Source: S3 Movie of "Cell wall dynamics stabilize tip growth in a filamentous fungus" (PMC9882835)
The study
The authors image living hyphae of Aspergillus nidulans, which elongate at their tips. They follow cell wall thickness, growth and the secretory vesicles that supply the tip, and build a mathematical model of tip growth.

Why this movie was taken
It is part of a test of what a mechanical obstacle does to a growing tip. Spores germinated overnight in microchannels containing microfabricated elastic posts (PDMS), and hyphae that happened to grow onto a post were filmed at 28°C. Left panel: bright field, showing hypha and post. Right panel: mCherry-RAB11 fluorescence, marking post-Golgi exocytic vesicles. No drug or trafficking mutation is mentioned. The clock is in minutes, 0 in the first frame and 26 in the last. The caption says "time lapses" and the layout and field differ between first and last frames, so the file may join more than one sequence and the clock may restart. The scale bar length is not stated for the movie; the related figure uses 2 µm.

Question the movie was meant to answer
Does meeting an obstacle affect the growth of the hypha and the vesicle signal at its tip, and if so, how?

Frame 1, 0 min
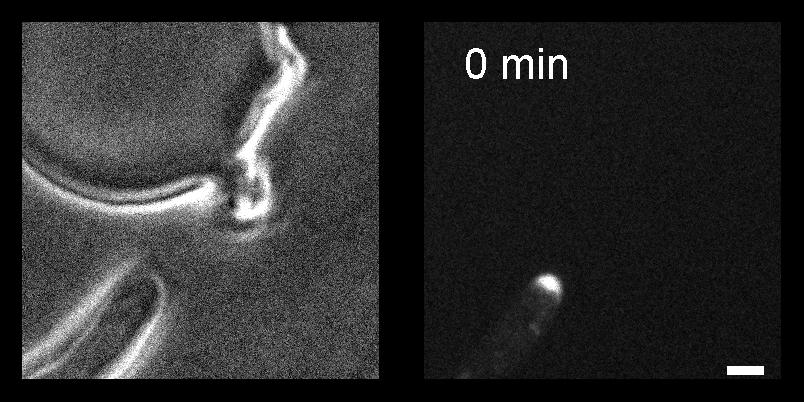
The hypha is still growing freely, or is at least poised to: its dome-shaped tip points toward the post, and a gap of roughly one to one and a half hyphal widths remains, so it has not yet touched the obstacle. mCherry-RAB11 is concentrated in a compact cap at the apex, with only faint signal and a small spot behind it, as expected of a polarised tip. One frame cannot show the growth rate.

A hypha elongates by adding wall and membrane almost only at its apex. From other work in *Aspergillus*, post-Golgi vesicles carrying RAB11 are moved by kinesin-1 and myosin-5 to the tip (PMC5880334), where they fuse and deliver membrane, wall-building enzymes and wall material. Turgor stretches this young, thin wall, which stiffens as it is left behind on the flanks. Steady growth therefore needs secretion to match expansion; otherwise the wall would thin and risk bursting, or thicken and stall.

The elastic post will test that balance by opposing expansion without directly disturbing trafficking. If secretion is coupled to wall mechanics, slowed growth should be accompanied by a weaker or displaced RAB11 cap; if it is not, vesicles should keep accumulating at the blocked tip. The cap measures vesicle abundance, the net of arrival and fusion, rather than secretion itself. This frame provides the pre-contact reference.

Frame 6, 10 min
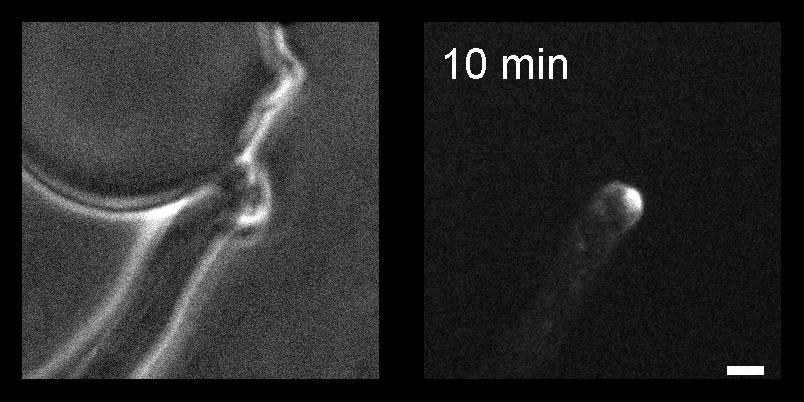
The hypha grows freely into the post, then is deflected and slowed. Its tip advances at a nearly constant pace until about 6 min, meets the post between 4 and 6 min and slides along its surface into the gap beside the irregular projection. Forward advance then halves from 6 to 8 min and falls to about a fifth from 8 to 10 min. Over the same minutes the shaft bows sideways away from the post, so compression is probably turning some elongation into bending, and forward advance alone overstates the loss of growth.

The RAB11 cap dims at 4 min, while growth is still undiminished, which could be focus or ordinary fluctuation; an unobstructed hypha in the same study shows similar brief dips. It is bright again at 6-8 min, so contact does not abolish vesicle supply. By 10 min the signal spreads around a blunter, wider apex and is strongest on the side away from the post. The total at the tip is no lower than during free growth, so secretion may be redirected toward less constrained wall, or vesicles may be accumulating because fusion slows.

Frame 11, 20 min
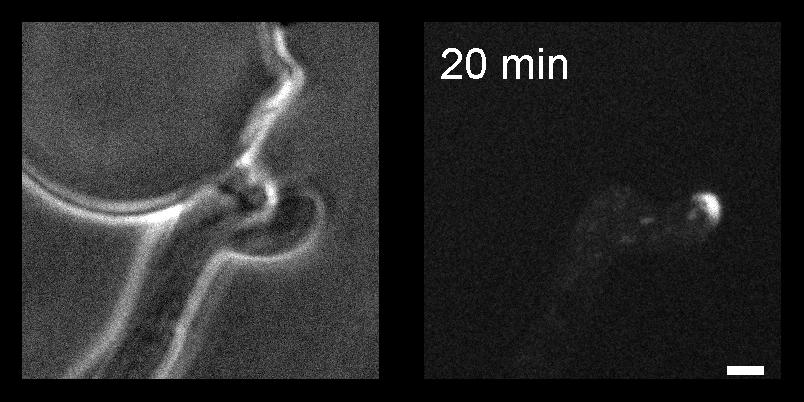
The hypha escapes the block by moving its growth site to the free side of the tip. Until about 14 min the apex barely advances and broadens against the obstacle; at 12 min RAB11 vesicles line its whole rounded front in patches, so supply continues but the single focus is partly lost. By 14 min they gather into one compact spot on the flank away from the post, and from 16 min a new, narrower tip is clear there, extending at nearly three quarters of the speed before contact. The old apex loses its vesicles, so polarity relocates rather than splitting into two tips.

The vesicle lining is already strongest on the free side at 12 min, before any outgrowth, suggesting that a bias in secretion precedes the turn. The compact spot, however, already sits on a small bump at 14 min, so two-minute sampling cannot show whether focusing or expansion comes first. Competition between polarity sites is a probable mechanism, not shown here. Redirection clearly happens, but total RAB11 at the blocked tip is at its highest at 12 min, so some vesicle accumulation before the escape remains possible.

The older shaft, which bowed strongly until 12 min, nearly stops bowing by 14 min, as expected if growth into free space stops adding to the compression. By 20 min the cap lies toward the post side and the tip curves around the projection.

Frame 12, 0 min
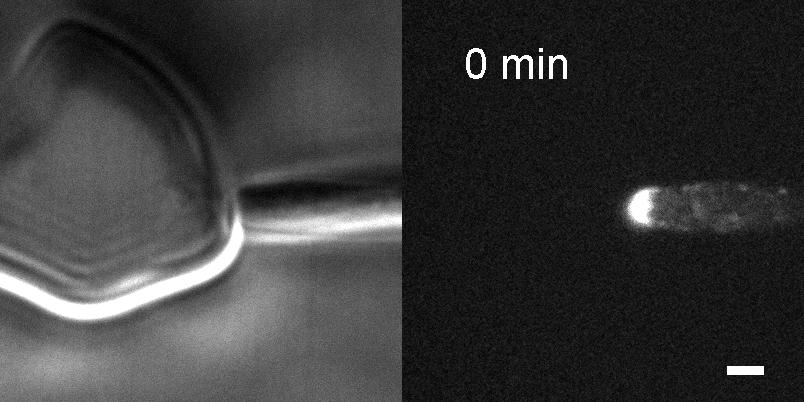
This is a second hypha, not the first one reset: the clock restarts at 0, and both the post and the approach differ, so nothing here continues the detour just described. This hypha meets a projecting corner of its post almost head-on. Its vesicle-filled apex lies at or slightly within the post edge if the two panels are aligned, so it is probably already touching, and this frame may not be a true pre-contact reference.

Its polarity is nonetheless intact. RAB11 vesicles fill a single dense cap, symmetrical about the growth axis and spanning the dome, so early contact has neither dispersed nor sidelined the supply. Fainter spots and strands behind it are probably carriers in transit and late-Golgi membranes. Brightness cannot be compared between the two hyphae, and one frame gives no growth rate. A head-on meeting offers no obvious free side, so it tests whether relocating the cap is a general response or depended on the first hypha's oblique contact.

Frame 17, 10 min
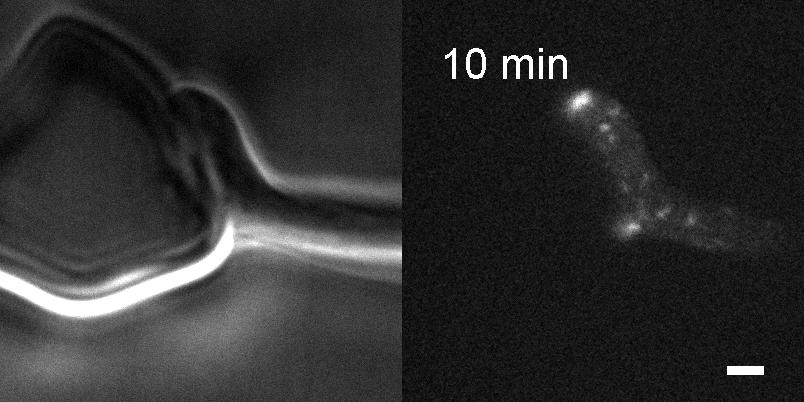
The second hypha also escapes by moving its growth site, within about 4 min of the start of filming, although when it first touched the post is unknown. At 2 min, with little advance, the dense RAB11 cap has faded by about a third and spread around the blocked dome. By 4 min it has refocused on one flank, and a new tip bends out along the post face. Growth then stays nearly steady to 10 min, with the cap leading, so relocation does not require an oblique contact. Loss of the focus before the turn is what blocked expansion would produce if it weakens vesicle clustering. The dimming alone is weak evidence, because the signal is also less sharp at 2 min and caps of freely growing hyphae fluctuate as much; the spread and sideways shift are the firmer signs. The older shaft is displaced away from the new tip's side, probably by the reaction to its push.

By 10 min RAB11 also gathers at the outer side of the bend, close to the original apex, where signal was faint at 8 min. The leading cap is smaller and dimmer, consistent with two sites sharing vesicles, but it is also less sharp, so focus may contribute. This may be an incipient branch, but outgrowth is not yet clear. Relocation without splitting, seen in the first hypha, may therefore not be general.

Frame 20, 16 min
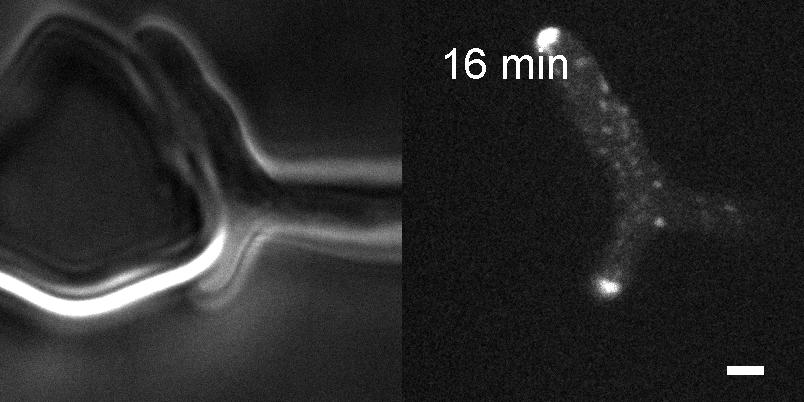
The second hypha now splits its growth: the outer-side RAB11 spot becomes a second tip, so the hypha straddles the post corner with two active apices. The new branch is visible beside the post by 12 min and bends around the other face by 16 min. Its tip advances only slightly more slowly than the leading tip, which keeps a steady pace.

At 12 min the leading cap sharpens with little change in total signal while the new one blurs and dims, so a shift in focus is a likelier explanation than competition; by 14-16 min both are bright. This weakens the earlier idea that vesicle sharing limits the leading cap; total supply probably rises, or vesicles are recruited from the shaft. Obstruction therefore does not impose a single polarity site, although one hypha cannot show that contact caused branching. In *Neurospora*, near-perpendicular collisions dissolve the apical vesicle cluster and two daughter tips then form along the wall (PMC6613077); here the second site follows the first by about 6 min.

The older shaft shifts back toward the first tip's side, mainly by 14 min, probably because the branch's push against the post offsets the earlier reaction.

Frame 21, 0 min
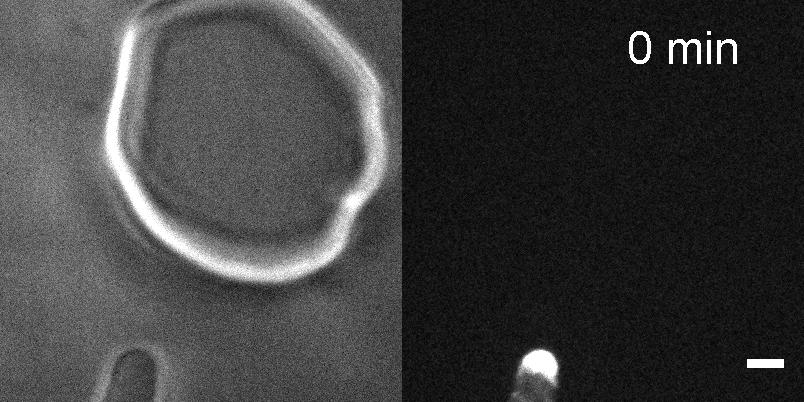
A third sequence starts here, almost certainly with another hypha: the clock restarts at 0 and a single unbranched tip approaches a rounded post, so the two tips just described have not reverted to one. This hypha is clearly free of the obstacle, with about two to three hyphal widths between its dome and the post along its growth axis. It therefore gives the clean pre-contact reference the second hypha lacked, although one frame cannot show its growth rate.

RAB11 vesicles fill the apical dome, with a sharp drop to dim cytoplasm behind, as expected where delivery to the tip is strongly polarised. The cap looks saturated, so moderate changes in vesicle number could be hidden; its shape and position will be more reliable than its brightness. If this hypha holds course, it should meet a sloping face off-centre, probably testing whether a glancing contact can be followed without loss of the vesicle focus.

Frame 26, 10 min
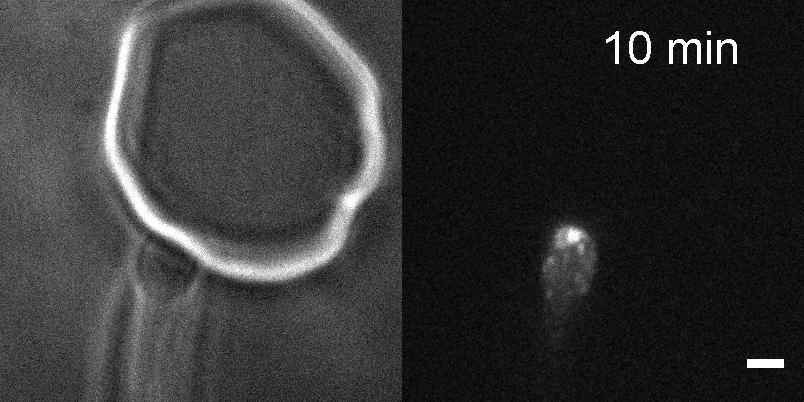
The third hypha stalls against the post, and its vesicle cap shrinks without relocating. It grows freely at a steady pace to 4 min, touches the post by 6 min, then advances only about a third as far per step. It curves into the sloping face and meets it only about 20° from perpendicular, so contact is more direct than the glancing one I predicted. Its push dents the post rim, and the region behind the apex swells by about a tenth, as expected if turgor expands still-soft wall sideways once forward extension is resisted.

RAB11 vesicles still nearly fill the dome at 6 min, when the tip is already touching; as growth slows the cap loses about 40% of its signal, and by 8-10 min it is a small apical focus with scattered cortical spots. The shaft blurs, so the hypha probably tilts or buckles out of focus and exaggerates the dimming; bleaching may add. Yet the tip's spots stay resolved, so some loss is probably real. This fits vesicle supply or clustering falling with growth, rather than pile-up. It differs from the first hypha, whose blocked tip kept its vesicles. Polarity still faces the post, with no escape tip yet.

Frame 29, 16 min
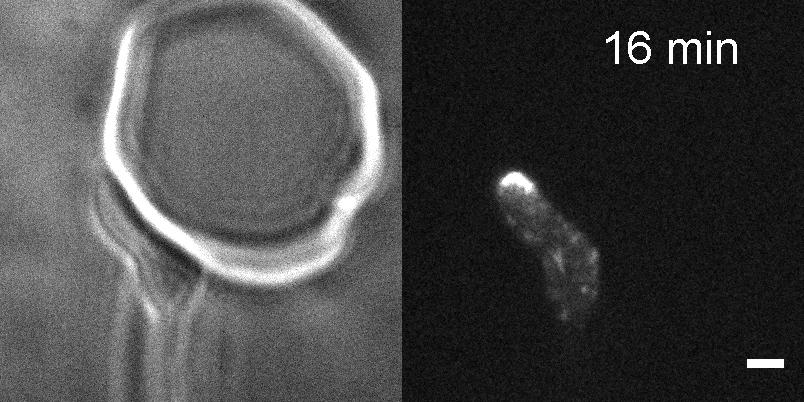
The third hypha escapes too, by shifting its vesicle focus to the flank and growing along the post face. By 12 min the small RAB11 focus has moved off the blocked apex to the side where the post slopes away. A narrower tip extends from there, a little farther in each step, reaching about three quarters of the pre-contact pace by 16 min, and its course turns increasingly along the curved face. No focus persists at the old apex, so this is relocation without splitting, as in the first hypha.

The RAB11 cap rebuilds as outgrowth resumes, from a spot to a crescent spanning the new dome by 16 min. This argues against bleaching as the main cause of the earlier dimming, although return to focus may contribute. Growth recovers sooner than the cap: from 12 to 14 min the tip advances nearly twice as far as from 6 to 8 min with a smaller cap. Vesicle accumulation may therefore follow growth rather than set it, though two-minute steps leave this uncertain. The swollen region keeps its width with only scattered spots, probably because its wall has stiffened. The post rim stays pressed in at the old contact, and the flattened stretch lengthens along the face as the new tip passes, so the hypha is probably still pushing sideways.

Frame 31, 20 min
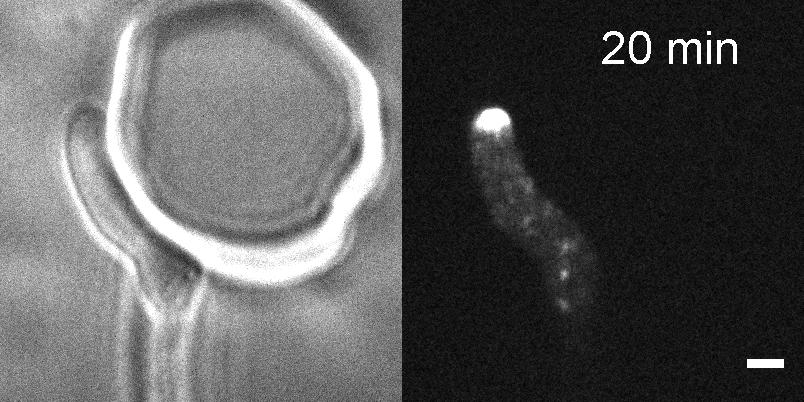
The third hypha has regained fast polarised growth and rounds the post, turning back toward its original axis. Its tip adds similar lengths in both steps, slightly more in the second, nearly nine tenths of its pre-contact pace, with no new stall. At 16 min the RAB11 crescent was already tilted to the post side of the tube, and the tip then turned that way, consistent with vesicle position steering growth. The turn follows the receding post face, so contact guidance or recovery of an internal growth axis could each explain it. In *Neurospora* the two go together: the vesicle cluster presses toward the wall, and the hypha resumes its former heading once past it (PMC6613077).

The cap deepens from a crescent to a filled dome by 20 min, resembling the pre-contact tip, although saturation prevents a count. Cap and growth rise together, but the cap enlarges by about half while the pace rises by only about a sixth, so vesicle abundance does not scale simply with elongation rate; arrival probably exceeds fusion until the store is rebuilt. The double bend persists, as expected of stiffened wall. The old apex holds only scattered spots, probably late-Golgi membranes or carriers, with no second tip.

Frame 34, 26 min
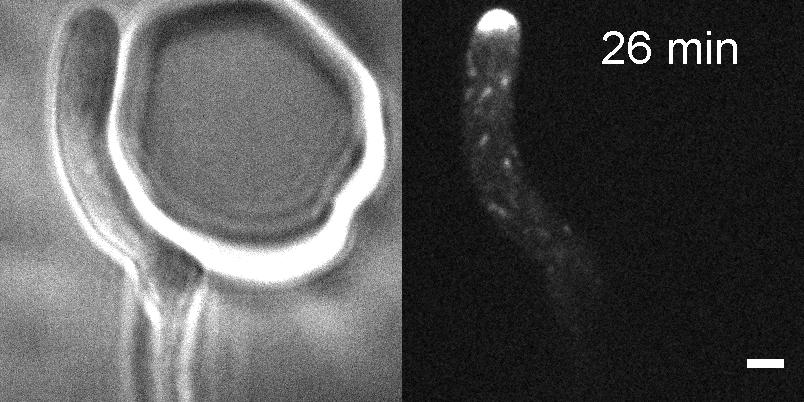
The third hypha settles into steady growth past the post, its tip gaining nearly equal lengths in each step to 26 min. The tube also widens at the apex by about a tenth, mainly at 24 min, reaching or slightly exceeding its width before contact. At a constant elongation rate, a wider tube needs proportionally more new wall and membrane per minute, so secretion has probably risen modestly.

The RAB11 cap spreads with the dome and becomes slightly shallower, while its overall extent stays about the same, suggesting that vesicle arrival now roughly matches fusion, within the limits of saturation. More spots, some elongated, lie along the new tube, probably carriers and late-Golgi membranes supplying the tip; focus could affect how many are seen.

The tip runs almost parallel to its original axis beside the post, leaning slightly toward it by the end, so contact guidance and an internal axis remain unresolved. The old bend persists without a second tip. Across the three hyphae, obstruction redirects or splits the vesicle focus, and growth resumes where it re-forms; the movie alone does not establish which drives which.

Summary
A hypha elongates by delivering RAB11 exocytic vesicles to its apex, where turgor stretches young wall that later stiffens. The movie joins three sequences, apparently of different hyphae.

The first grows freely, touches its post at 4-6 min, and its forward advance halves by 8 min and nearly stops by 10-12 min while the shaft bows. RAB11 spreads over the blunted apex by 12 min and refocuses on the free flank by 14 min. A narrower tip is clear there from 16 min, and the bowing ceases.

The second is probably already in contact at 0 min. Its cap fades and spreads at 2 min and refocuses on one flank by 4 min, where a tip grows out. Vesicles gather at a second site by 10 min, and by 16 min two active tips straddle the post corner.

The third touches by 6 min, slows to about a third of its pace and swells slightly, while its cap shrinks to a small focus. This moves to the flank by 12 min, and growth resumes. The cap refills by 20 min, and growth past the post is steady to 26 min.

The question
Partly answered. Meeting the post slows forward growth, clearly in the first and third hyphae, which were seen before contact. In all three the RAB11 focus is disturbed and re-forms on a less obstructed flank, where fast growth resumes. The best evidence is 8-16 min in the first hypha, 2-4 min in the second and 4-20 min in the third.

The amount of vesicle signal does not respond alike. In the third it falls by about 40% during the stall and recovers with growth. In the first, the blocked tip keeps its signal or gains some until the escape, so accumulation there is not excluded. The second fades by about a third at 2 min, but an unobstructed hypha filmed in the same study shows brief dips of about half, so brightness alone is weak evidence.

The movie does not show whether growth controls secretion or the reverse. Focus drift, saturation, three hyphae and the lack of matched unobstructed controls limit the conclusion, and fusion and wall thickness were not measured.

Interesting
1. The second hypha forms two tips, whereas the others relocate one. In *Neurospora*, near-perpendicular collisions dissolve the vesicle cluster and split the apex, while shallow ones are followed along the wall (PMC6613077). Here the third hypha also hit nearly perpendicularly but did not split, so angle alone does not decide; a corner offering two open faces may matter. The split is clear, but its cause is uncertain. Varying angle and post shape separately while imaging a polarity marker such as active Cdc42, with unobstructed controls for branching, would test this.

2. In the third hypha, growth seems to change before the cap does: the cap is nearly full at contact and shrinks as growth slows, then growth quickens while the cap is still small. Vesicle accumulation may therefore follow expansion, and cap size is not a direct readout of growth. I am only moderately sure, given two-minute steps, saturation and focus changes. Faster, unsaturated z-stacks with an exocyst marker, plus photobleaching of the cap, could separate arrival from fusion.

3. The blocked third hypha swells slightly behind its apex, then escapes through a narrower tip while the swelling keeps its width. Wall stiffening may fix that shape, and the reduced cap may set the new tip's width. The narrowing is fairly clear, the swelling small, and the mechanism speculative. Wall-thickness imaging and osmotic shifts during contact would test it.

